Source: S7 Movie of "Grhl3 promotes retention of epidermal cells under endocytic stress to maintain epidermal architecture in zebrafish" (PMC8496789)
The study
The authors work on the two-layered epidermis of zebrafish embryos, mainly its outer layer, the periderm. They use mutants and morpholino knockdown to test what the transcription factor Grhl3 does there, alone and together with loss of the motor protein Myosin Vb.

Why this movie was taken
It belongs to a set of live confocal movies comparing cell features between control, grhl3 and grhl3;myoVb knockdown embryos. This one shows the head periderm of a grhl3 morphant (morpholino-injected) embryo, between 36 and 38 hours post fertilization. The cldnB:lynEGFP transgene marks cell membranes and also some intracellular membrane compartments, shown here in greyscale. Single panel, cropped in time and area; each frame is a maximum intensity projection of a confocal stack, so different depths are overlaid. One stack every 90 s; the printed clock (min:s) runs from 00:00 to 112:30. Scale bar 25 µm. The red arrow was added by the authors.

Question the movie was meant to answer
What do the membranes of peridermal cells look like, and how do they behave over time, when grhl3 is knocked down?

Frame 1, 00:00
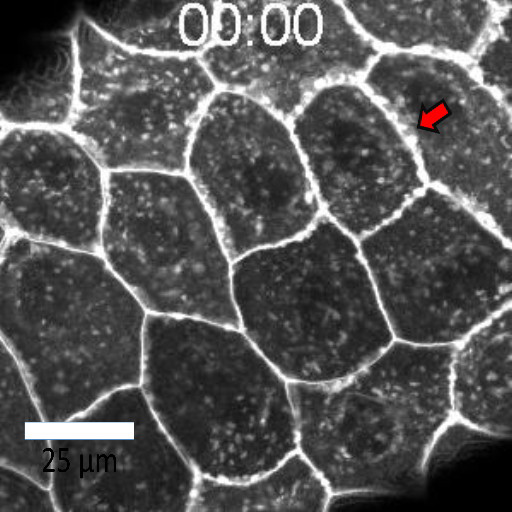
The periderm is the embryo's outer skin layer, a sheet of thin, flat cells sealed to one another by tight and adherens junctions, over a basal layer on a basement membrane. Its cells must stay sealed while continually delivering membrane to their surfaces and retrieving it by endocytosis. In other epithelia, Grainyhead-like factors such as Grhl3 drive genes for junctions and barrier differentiation, while Myosin Vb carries recycling endosomes along actin toward the surface. Here only Grhl3 is knocked down, so the movie asks whether peridermal membranes stay stable without normal levels of it. LynEGFP is lipid-anchored to the inner face of membranes, so it reports membrane, not junction proteins.

At the start the sheet is continuous: polygonal cells, mostly 25–35 µm across, meet without visible gaps. Many puncta inside them are probably endosomes and other trafficking vesicles; darker central areas may mark nuclei. The borders differ, however. Many are thin and smooth, but those around the arrowed cell are thick and beaded, with hazy membrane spreading toward the neighbour. That could be folded or protruding lateral membrane, or vesicles clustered at the contact; in a projection, a slanting border or deeper membrane would look similar. Only time can show whether it is active.

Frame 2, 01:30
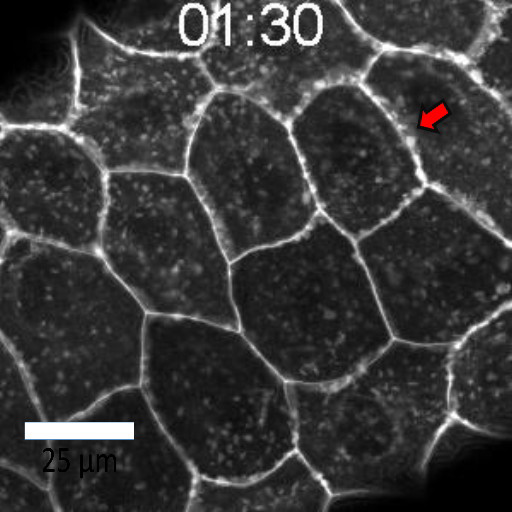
The sheet holds its architecture over these 90 s. Cells keep their neighbours and their vertices barely move, so contacts remain intact and no border visibly shortens or opens. LynEGFP is dimmer by about a third in every cell alike, a single even step that fits a display or acquisition change better than bleaching or loss of membrane.

With less glare, the thick borders around the arrowed cell look less like one swollen membrane: a thin, continuous contact line runs beside rounded membrane bodies and haze, mostly on the neighbours' side. Several bodies keep their places, including one inside the adjoining cell near a vertex, so they last longer than one interval. They could be membrane folds or small protrusions from the lateral face, or large endosomes held near the contact. Many of the small puncta within cells, by contrast, cannot be matched between frames, as expected if vesicles move within 90 s, though small depth shifts would also scramble them.

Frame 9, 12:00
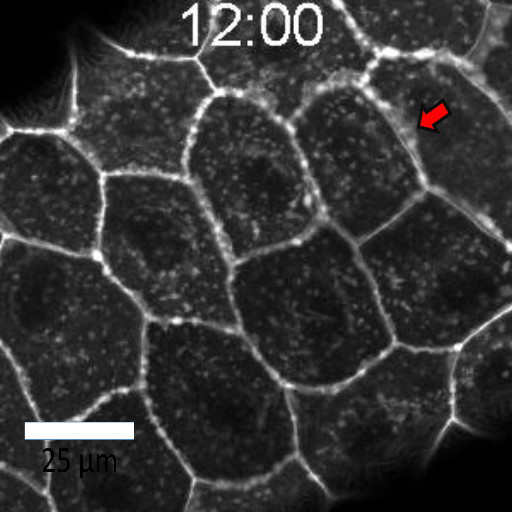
The peridermal cells keep every contact while different levels of those contacts come into view, so much of the apparent change is probably not remodelling. Nuclear areas emerge in the second cell inward from the arrow and in several cells beyond it, and cells at the far edge of the sheet slip out of the sampled volume, both signs that sampled depth slides across the curved head. Over the same minutes the short border two cells to the arrowed cell's side, smooth at 01:30, carries a comb of small bumps by 04:30, mostly on one side, and the long border beside it turns from a thin line with one-sided haze into beads by about 09:00.

At the arrowed contact, a fine line bows away from the beads by 10:30–12:00, with haze and membrane bodies left on the neighbour's side. One contact thus shows a smooth level and a level that is folded or protruding, as expected if lateral membrane spreads in short projections past the junction line. Vesicles gathered at the contact remain possible. Whether Grhl3 loss causes this needs the control.

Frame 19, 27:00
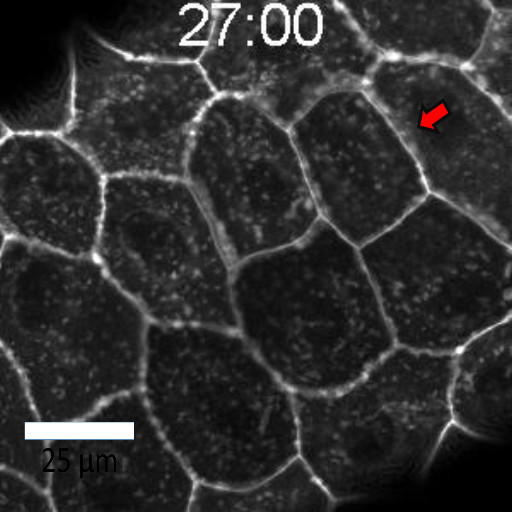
The arrowed cell's contacts look smooth again, but their membrane bodies are probably still there. The border with the next cell inward is studded at 16:30 and a fine line by 19:30, and the outer end of the arrowed contact and the arched border beside it also thin to a line, while a band of haze persists on the neighbours' side. In the same minutes nuclear areas of inward cells fade and cells at the far edge of the sheet come back into view, so sampled depth has moved the other way. Along the arrowed contact, bumps on the neighbour's side at 27:00 line up with those at 12:00, which would not be expected if folds had been flattened and replaced.

The fine line is therefore probably the level of the apical junctions, and the bumps and haze are lateral membrane that spreads under or over the neighbour. The comb-like border and some contacts nearby remain rough, so borders differ in how much they project. In the second cell, a rounded body with a branched stalk stays beside the inner vertex from start to end of the interval, far longer than the small puncta last. Every cell keeps its neighbours.

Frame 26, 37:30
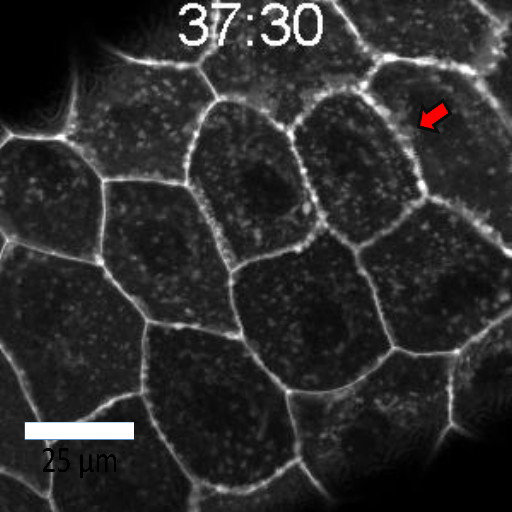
The arrowed contact shows its membrane bodies again, in the places they held before, so they are lasting structures that come back into view. The arrowed border broadens at its outer end by 28:30–30:00, and by 33:00 beads also stud the arched border and the border with the next cell inward, a fine line at 27:00. By 37:30 the arrowed contact is beaded along most of its length, and the border continuing from its inner vertex carries short, spiky projections on one side. Neighbours are kept and no gap opens.

These spikes favour small, probably actin-supported protrusions or folds of lateral membrane over vesicles parked nearby, though lynEGFP cannot show actin. Meanwhile, several borders farther inward, thick or rough at 27:00, thin to smooth lines. Nuclear areas of inward cells sharpen and cells at the far edge of the sheet drop from view as this happens, so changing sampled depth on a curved head is the likelier cause of both the beading and the opposite change. The rounded body with its branched stalk keeps its place near the shared vertex in the adjoining cell.

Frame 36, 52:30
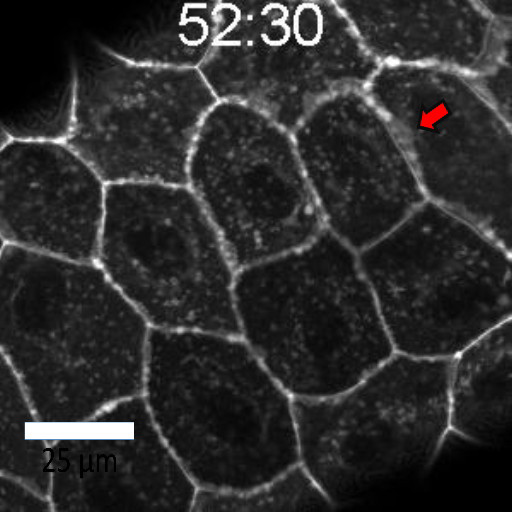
The arrowed contact separates into two outlines, which reveals how far its lateral membrane spreads. Membrane bodies line it through 45:00; by 48:00 a fine line runs along the arrowed cell's side, and between it and the neighbour lies a hazy wedge up to about 3–4 µm wide that holds its shape to 52:30. Bodies remain within the wedge and at its outer end, in the same positions along the contact as before. The border beyond its inner vertex changes in the same step, exchanging most of its spikes for a line with a faint parallel edge. The wedge is probably a broad overlap, where lateral membrane slopes under or over the neighbour, or a flat basolateral protrusion seen face-on.

Farther inward, formerly smooth borders become bumpy as dark nuclear areas emerge, and cells at the far edge of the sheet return to view. Sampled depth has therefore shifted, and smooth lines, haze and beads are probably different levels of one contact. The stalked body near the shared vertex persists, and every cell keeps its neighbours, so adhesion holds despite reduced Grhl3.

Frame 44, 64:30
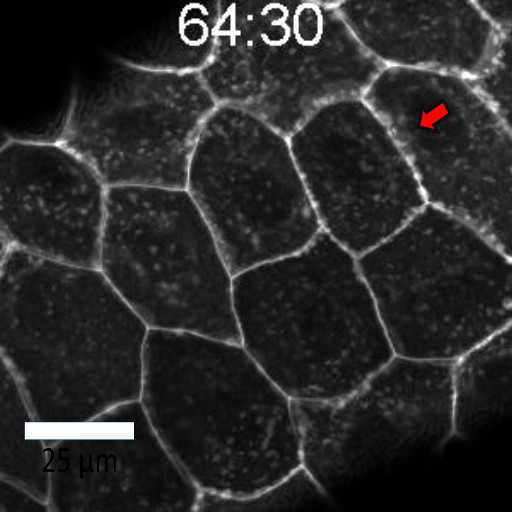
The arrowed contact is seen as beads again: the fine line and wedge still show at 55:30, but by 57:00 membrane bodies line the neighbour's side, and they stay through 64:30. They occupy nearly the same positions as the bodies seen at 45:00, so they were probably not built afresh. Borders of cells farther inward do the reverse, thinning from bumpy to fine, almost straight lines by 63:00, and the arched border beside the outermost cells becomes a line with one-sided haze.

Nuclei make depth the likelier main cause. Dark nuclear areas strengthen in the arrowed cell and appear in its neighbour, while those of cells farther inward fade and cells at the far edge of the sheet slip from view. A plane tilted against the curved head would sample different levels of different contacts in this way. Lateral membrane that projects past the junction line would then look beaded at one level and smooth at another. Real remodelling may add to this, but is not needed to explain it.

The stalked body near the shared vertex is dimmer by 63:00 but still in place. Every cell keeps its neighbours, so adhesion still holds.

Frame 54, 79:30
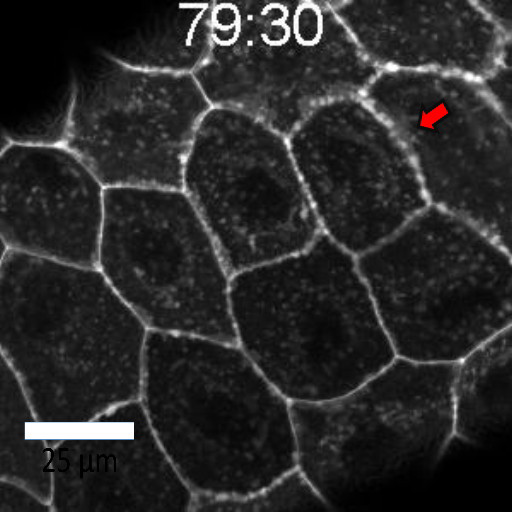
The peridermal cells keep every neighbour while the visible level of their contacts changes, mostly in one step between 72:00 and 75:00. In that step dark nuclear areas emerge in several inward cells, cytoplasmic puncta look finer, borders around the second cell inward from the arrow become studded, and cells at the far edge of the sheet return to view. The simultaneity across many cells points to a shift in sampled depth.

Beads do not simply mark the nuclear level, however. The arrowed contact stays beaded and hazy although its neighbour's nuclear area fades, and farther inward a cell gains a nuclear area while its curved border changes from hazy to a fine line. Contacts therefore probably differ in how far their lateral membrane folds or overlaps the neighbour, and on which side.

In the second cell, the body near the inner corner sharpens again from 75:00, with its rounded head and branched stalk in the place they have held so far. Something that keeps its form this long is unlikely to be an ordinary trafficking vesicle. It could be a stable membrane fold or a tubular compartment; lynEGFP cannot distinguish them.

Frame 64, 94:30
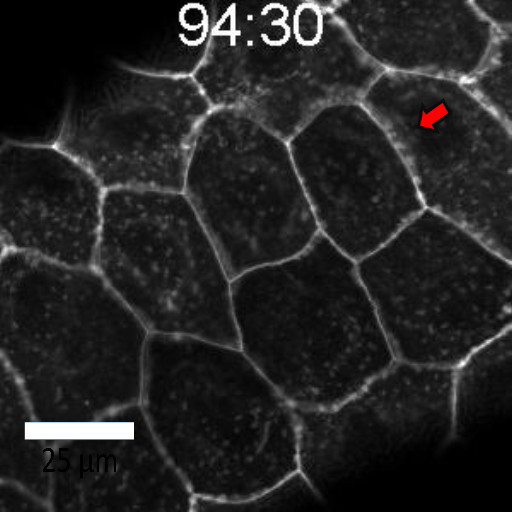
The arrowed contact fades toward a fine line, this time gradually: beads line it through 87:00, become less distinct over 90:00–91:30, and by 94:30 a fine line runs beside a hazy, faintly streaked band on the neighbour's side. Weak bumps persist in that band, strongest at its inner end, so the projecting membrane has not been wholly withdrawn. The arrowed cell's border with the next cell inward also loses its beads. The neighbour's dark nuclear area grows distinct over the same minutes.

Elsewhere, contacts toward the opposite side of the sheet roughen, and the lower border of the central cell turns from smooth to bumpy, as several inward nuclear areas fade and cells at the far edge slip from view. A slow slide of sampled depth explains most of this; some local flattening of lateral membrane is possible at the arrowed contact.

The stalked body in the second cell dims but can still be traced at 90:00, while a thin, slightly curved rod in the lower cell becomes clearer. That rod has kept its place since the start, so it is another stable structure rather than a new tubule. Every cell keeps its neighbours, so adhesion holds.

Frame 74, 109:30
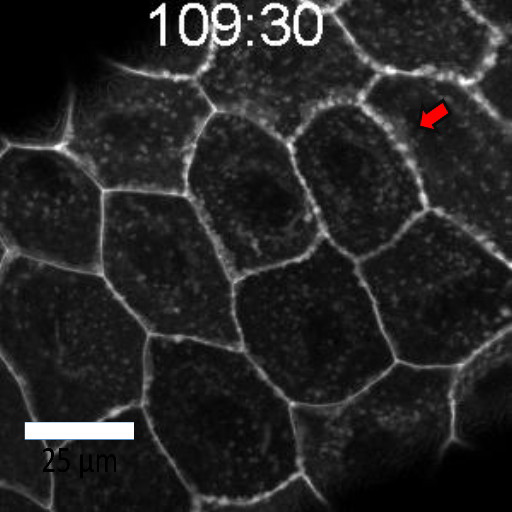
The peridermal cells keep every neighbour while their contacts change appearance again, mostly in one step between 99:00 and 102:00. Borders at the side of the sheet away from the arrow go from rough to fine, straight lines, and the central cell's lower border smooths too. The arrowed cell and the second cell do the reverse: beads line their borders by 105:00 and remain at 109:30, as the second cell's dark nuclear area emerges and cells at the far edge of the sheet return to view.

Some vertices among the newly smooth borders shift by roughly 1–2 µm in the same step, without any neighbour exchange. This fits slanting lateral membranes sampled nearer another level, so a depth shift or tilt is probably the main cause. The beads on the neighbour's side of the arrowed contact lie where weak bumps lay at 94:30, and then persist for several intervals, as expected of folds or small protrusions rather than passing vesicles.

The stalked body near the second cell's inner corner sharpens with the nuclear area, so it had only dimmed with sampled depth.

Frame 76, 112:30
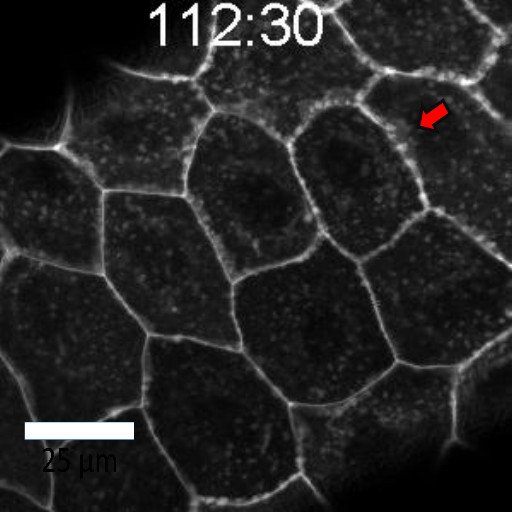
The sheet barely changes over these last 3 minutes: every peridermal cell keeps its neighbours and vertices, and no gap opens. The main difference is local. By 112:30 the outer part of the arrowed contact has partly smoothed into a more continuous line, with a small patch of haze on the neighbour's side, while its inner half and the arched border stay beaded. Several beads keep their positions throughout, which fits folds or small protrusions of lateral membrane better than passing vesicles. The partial smoothing could be the start of flattening or a slight change in sampled depth. The stalked body in the second cell fades but remains traceable.

Over the whole movie, these cells with reduced Grhl3 hold their adhesion while short, lasting irregularities of lateral membrane flank many contacts. Changing depth brings them in and out of view and accounts for most of the synchronous switches between beaded, hazy and smooth. Slower rearrangement of the irregularities is likely but unproven, and only the control can show whether Grhl3 loss causes them.

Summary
The periderm is a sealed sheet of flat cells that must keep its contacts while membrane moves to and from its surfaces. In these cells with reduced Grhl3, adhesion holds from 00:00 to 112:30: the cells followed keep their neighbours, no gap opens, and none is seen dividing or leaving. The sheet shifts about 5 µm as a unit, through tissue movement or sample drift. Many contacts are flanked by beads, short spikes or haze, probably folds or small projections of lateral membrane. At the arrowed contact they lie on the neighbour's side, reach up to about 3–4 µm, and keep nearly the same positions for tens of minutes, even when the contact looks smooth (27:00, 52:30, 94:30). Those smooth episodes are mostly changes in sampled depth. Cells at the far edge slip out of view until about 13:30, 40:30, 67:30 and 96:00 and return over the next 9–11 minutes, while nuclear areas fade and emerge. Signal drops by a third in one even step at 01:30, probably a display or acquisition change, then by another third by the end, probably mainly through bleaching.

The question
With Grhl3 knocked down, peridermal membranes form an intact polygonal network with many intracellular puncta, and many contacts carry short lateral irregularities (12:00, 37:30, 79:30, 109:30). In the companion control movie, borders are mostly single, even lines with only occasional small bumps although nuclei are in view; brightness along borders varies about half as much as here. This supports an effect of reduced Grhl3, but it compares one embryo with one, at different display and depth. In the double knockdown with Myosin Vb, flat sheets and filaments spread 10 µm or more from some borders and change shape; the authors call them basolateral projections. The haze here resembles a short, slower version. In wild-type periderm E-cadherin increases toward the basal side [PMC6975926], and Grainyhead-like factors regulate E-cadherin in other epithelia [PMC8911041], so weaker basolateral adhesion could let lateral membrane project while the apical seal holds. LynEGFP does not test this.

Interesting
1. Haze at the arrowed contact always lies on the same neighbour's side (27:00, 52:30, 94:30). At 48:00–55:30 a fine line and an outer hazy edge are seen together, so probably one cell spreads under or over the other. A contact slanting on the curved head is the alternative. Mosaic two-colour membrane labelling with side views would show which cell owns the haze.

2. Two structures hold their place throughout: a rounded body with a branched stalk near the second cell's inner corner, and a thin rod in the lower cell. They dim and sharpen with depth but can be traced from start to end. They could be stable folds, tubular compartments, or membrane gathered along a sensory axon, since such membrane domains lie beside axons in zebrafish skin by 32 hours [PMC6450671]. An axon reporter, Rab11 or Rab5 markers and an extracellular dye would distinguish these.

3. The pattern of bumps along the arrowed contact matches well over 12 minutes but much less over an hour, so projections may be replaced or slide slowly. I am only moderately sure, because depth and alignment also vary. Original stacks, flattened to the sheet surface, plus an actin reporter would test this.

